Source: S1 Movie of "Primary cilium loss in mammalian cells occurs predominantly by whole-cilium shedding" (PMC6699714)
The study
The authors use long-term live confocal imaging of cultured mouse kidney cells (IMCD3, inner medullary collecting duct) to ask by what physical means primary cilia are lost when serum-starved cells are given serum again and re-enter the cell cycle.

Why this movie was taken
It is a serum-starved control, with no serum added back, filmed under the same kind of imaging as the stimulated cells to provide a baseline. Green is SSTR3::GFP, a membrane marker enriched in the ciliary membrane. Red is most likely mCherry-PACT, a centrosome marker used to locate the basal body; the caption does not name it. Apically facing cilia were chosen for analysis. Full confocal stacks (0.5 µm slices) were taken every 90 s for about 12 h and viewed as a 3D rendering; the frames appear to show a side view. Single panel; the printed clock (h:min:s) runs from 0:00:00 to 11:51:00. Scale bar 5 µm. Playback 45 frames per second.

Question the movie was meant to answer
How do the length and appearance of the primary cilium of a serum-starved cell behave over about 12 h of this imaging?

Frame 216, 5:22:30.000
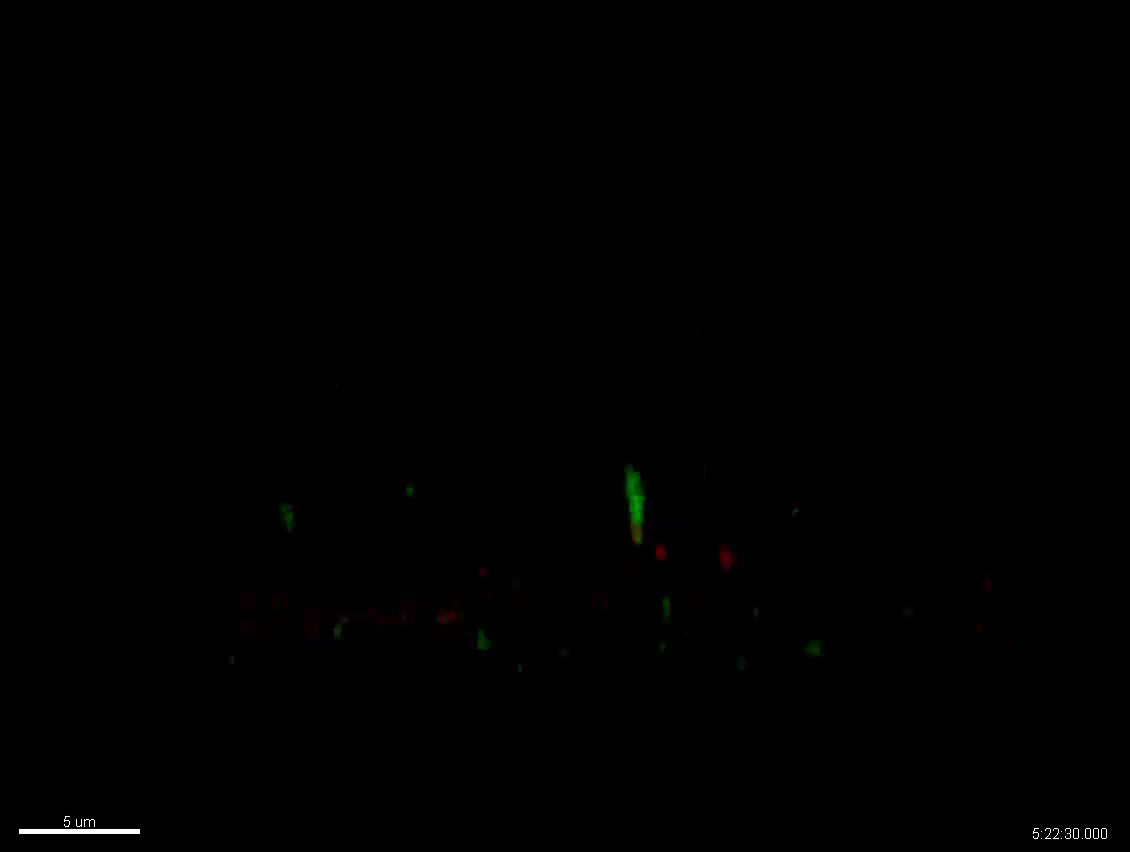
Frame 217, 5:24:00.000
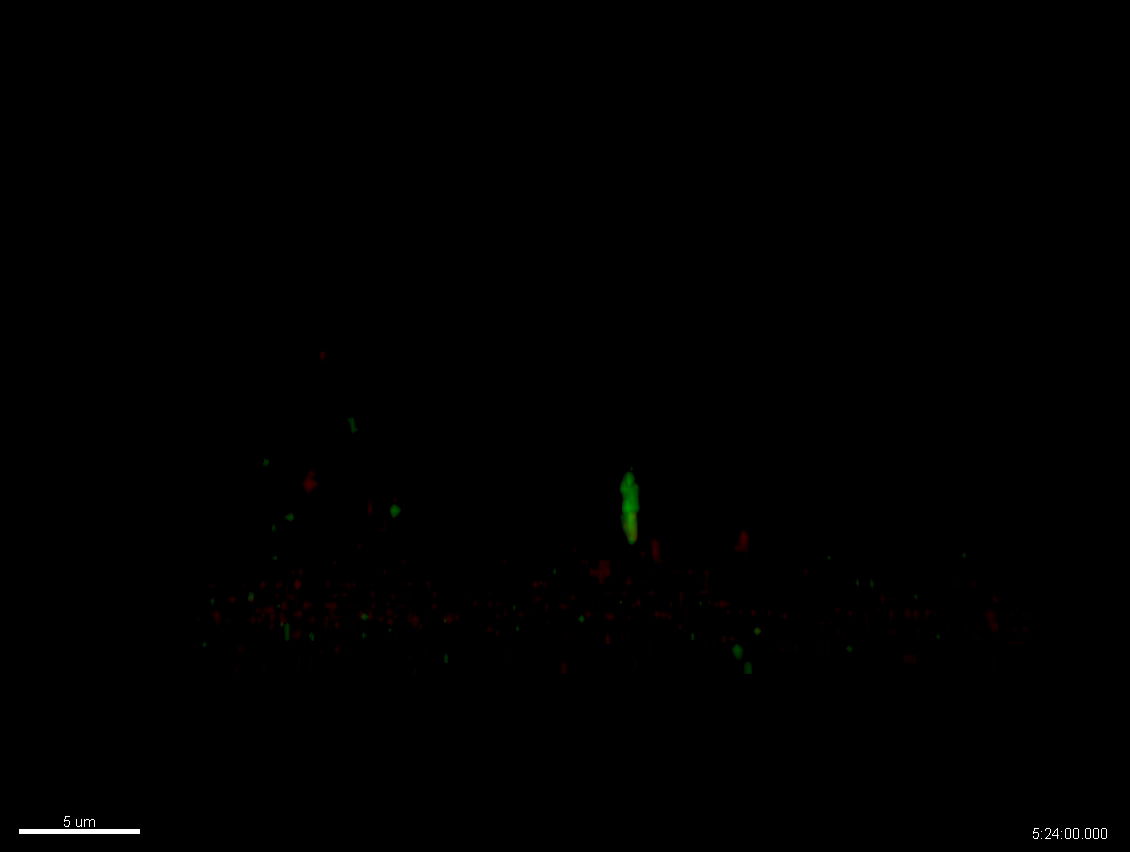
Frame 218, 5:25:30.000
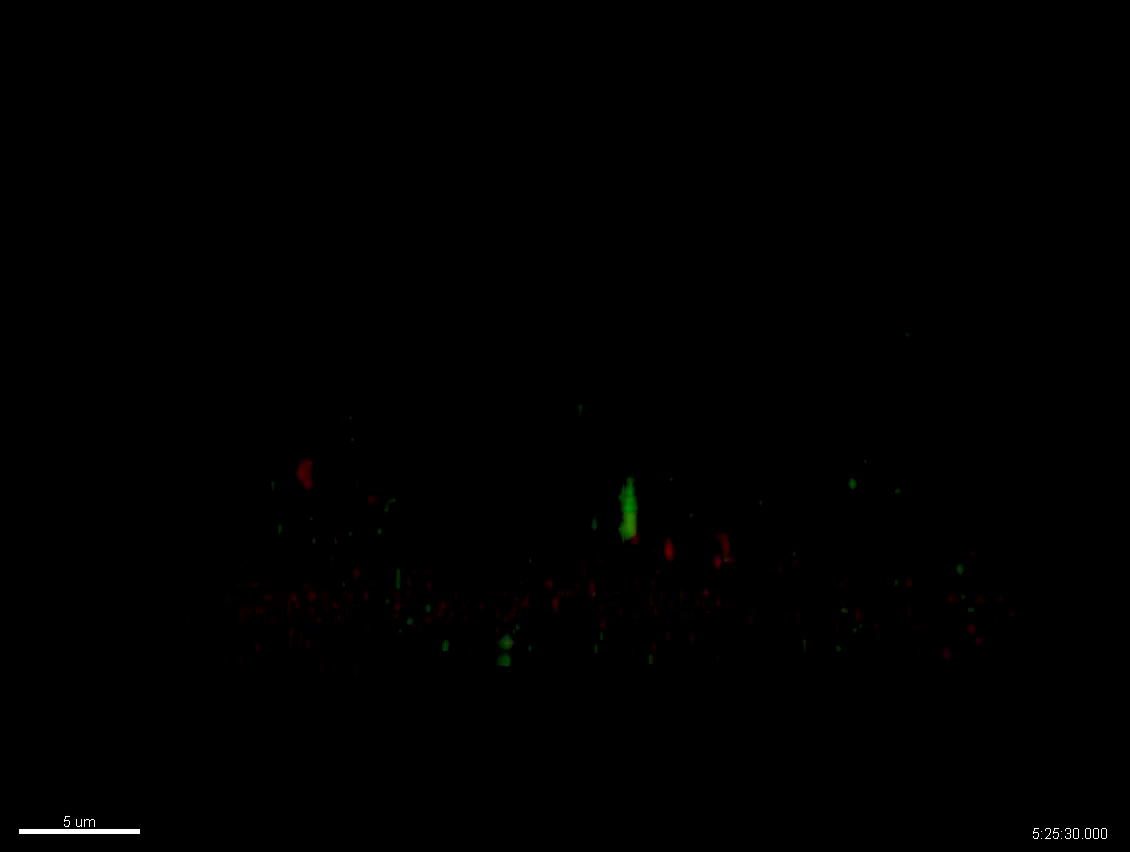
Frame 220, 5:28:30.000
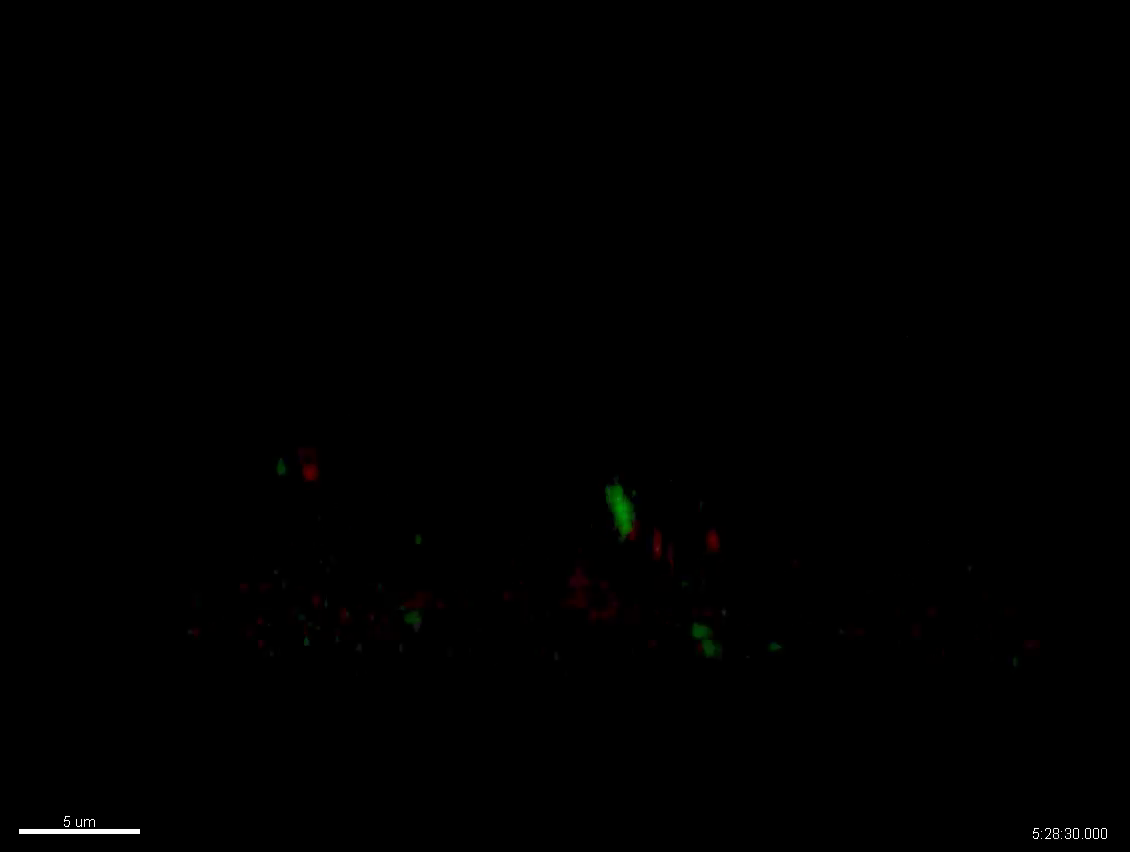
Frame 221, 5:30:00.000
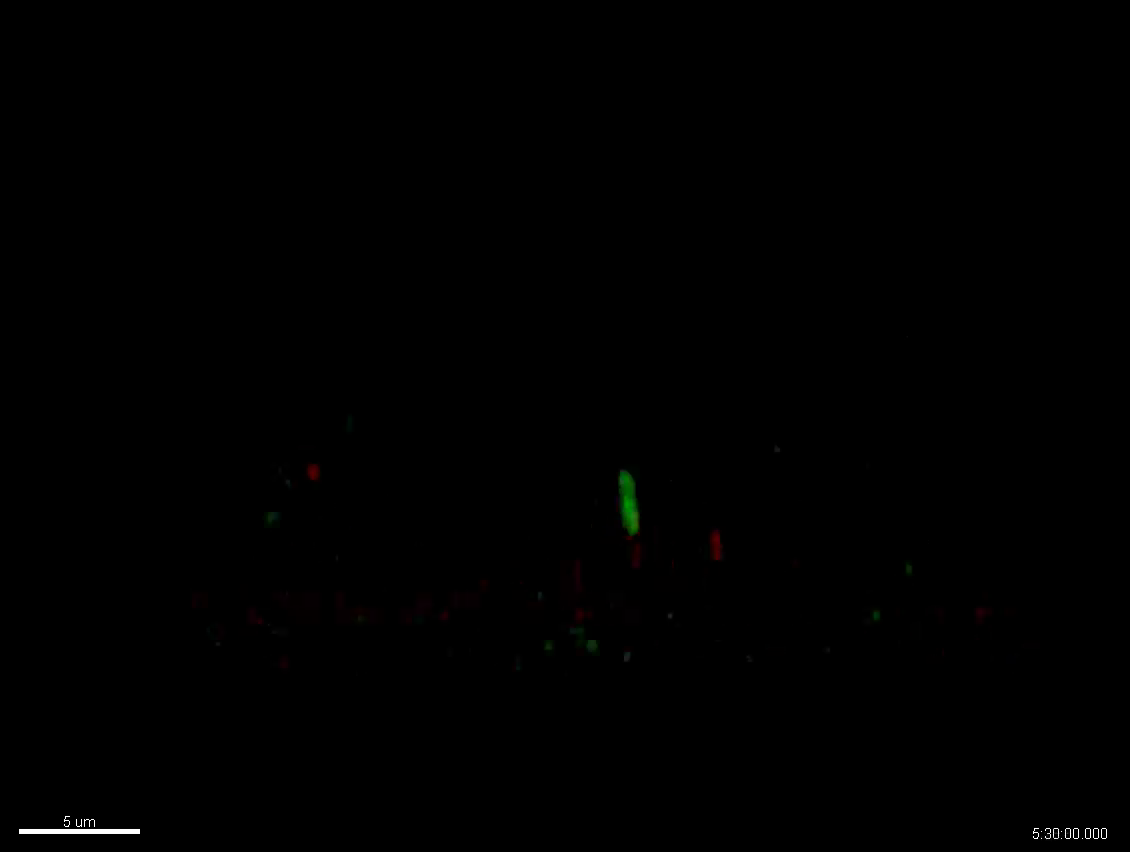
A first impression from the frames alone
Foot moves like a sawtooth: repeated slow advances with faster returns every few hours. SEEN (contact-sheet estimates, about 20 min sampling): the foot makes three slow excursions in the same direction, about 10 µm from 4:24 to 6:04, 7 µm from 7:08 to 8:48 and 9 µm from 10:09 to 11:40. Each takes about 1.5 to 1.7 h, at roughly 4 to 6 µm/h. Between them it goes back: about 6 µm from 3:55 to 4:24, 3 µm from 6:25 to 6:45 and 8 µm from 8:48 to 9:07, a peak rate of roughly 25 µm/h. Turning points near 3:55, 6:15, 8:45 and 11:40 are 2.3 to 3 h apart. The notes call this drift or migration and do not describe a rhythm. KNOWN: cells in crowded epithelia can show back-and-forth velocity oscillations over hours, driven by actomyosin and cell-cell tension. INFERENCE: this cell may crawl or be pulled, then recoil, carrying its cilium; the basal body could also move within the apical cortex. Few cycles and sparse sampling make periodicity tentative.

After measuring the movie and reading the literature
A cilium's foot creeps forward, twice snaps back
Over 12 hours the base of one resting kidney cell's cilium wandered about 17 µm sideways, creeping one way at about 4 to 6 µm per hour and twice going back 6 to 9 µm within 20 minutes; with one cell and two such events, neither a rhythm nor a cause is established.

What could not be tested comes first. This is one cell in one movie, with no outline, nucleus, force readout or inhibitor, so the cause is open. The pattern did not repeat in the two other movies long enough to test (0 of 2), and both of those are serum-stimulated.

I tracked the cilium's foot in every frame with the green base and the red basal-body spot, which agree to about 0.35 µm. All three stated advances are there: 9.9, 6.9 and 9.0 µm, at 4 to 6 µm/h. Two of three returns are fast: 6.4 µm near 4 h and 8.6 µm near 9 h, each within 20 min, at 21 and 27 µm/h. The third is 9 µm/h, and an earlier cycle is symmetric. The slow-fast asymmetry is therefore borderline (p about 0.03 to 0.10 by lag) and depends on two events.

The rhythm is not established. The spectral peak does not differ clearly from shuffled motion (p 0.06 and 0.11). Four peaks are evenly spaced at one band of thresholds, not at others.

Drift was tested by masking the cilium and aligning the remaining red layer. Stepwise, the layer shifts only 0.2 and 0.3 µm in the two fast returns while the foot moves 5.9 and 7.7 µm, so stage drift does not explain them. For the third return two versions of the test disagree. In the first 4 h about a third to a half of the motion is shared with the layer, by drift or collective movement. Just before and during the first return, a neighbouring spot also moved several micrometres, so a push from neighbours is as possible as a recoil.

The foot rose 4.8 µm at the first return, of which about 1.5 µm was shared by the layer. The smaller rise at the second may be wholly shared.

Other cilia in these movies also travel far: S2 about 32 µm one way and partly back, S4 above 30 µm/h in both directions, without asymmetry.

The paper reports length only and its stills are re-centred. Ordinary precedents exist: confluent corneal cells at 12 µm/h (PMC7075903), and basal bodies shuttling in zebrafish floor plate (PMC11393834). Seen: an irregular, persistent walk with two quick set-backs. Inferred: that the cell carries the foot (60%) rather than the basal body sliding in its cortex (30%).

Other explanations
1. Stage or field drift. Rejected as main cause of returns 1 and 2. Not rejected for return 3 (a check and 39 disagree) and contributes perhaps a third to a half of motion in the first 4 h, where it cannot be told from collective cell motion. The three advances are not matched by the layer in reliable steps. About 10% as the main explanation overall.

2. Basal body sliding within a stationary apical cortex, about 30%. For: zebrafish floor-plate basal bodies shuttle at 0.2 µm/min, 12 µm/h (PMC11393834); the nucleus in Fig 1A is around 20 µm long against its 5 µm bar, so a 17 µm range could fit in one cell. Against: partial co-movement of neighbours. Not separable without a cell outline.

3. Self-sustained oscillator near 2.4 h, about 7%. For: even peaks at prominence 3-4 µm. Against: spectral tests, threshold dependence, absence in S2 and S4.

4. Focus jump as cause of the rise. Accounts for at most about 1.5 of 4.8 µm at return 1; could account for much of the rise at return 2.

5. Projection or tilt: does not explain the lateral path, since the red spot moves too; motion along the viewing axis is invisible.

6. Tracking error: rejected.

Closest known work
Nearest: PMC7075903 (passages opened). Confluent corneal epithelial cells move spontaneously at 12 ± 2 µm/h, persistent motility coupled to sheet elasticity. Same: spontaneous motion at this scale. Differs: other cell type, sheet-wide flow, no cilium.

PMC11393834 (review, passages opened): floor-plate basal bodies move back and forth at 0.2 µm/min. Same: back-and-forth basal bodies at similar speed. Differs: within one apex, developmental polarity, motile monocilia; original study not opened.

PMC6131553 (abstract only): serum-deprived then restimulated keratinocytes migrate together; differs, as movement follows serum.
PMC13244296 (abstract opening only): MDCK apical flatness; a lead for height changes.

Hours-period epithelial oscillations are known from memory but were not retrieved (searches 22, 26, 27, 33, 34, 36) and are not used as evidence.

Left as new: only a 90 s record of one starved IMCD3 cilium's foot with two fast set-backs.

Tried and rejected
Frozen or spliced frames (none). Tracking error. Stage shift for returns 1 and 2; unresolved for return 3. My first statement that the layer stayed at one height during the rise was wrong: it rose about 1.5 µm. Spectral periodicity. Peak-spacing regularity (threshold dependent). Sideways-upward coupling (weak). S2 and S4 tracks of a check jumped after cilium loss and were replaced by truncated tracks. Individual red spots are insecure after about 4 h because the layer bleaches. My earlier argument that 17 µm is too far for one apical surface was dropped after Fig 1.

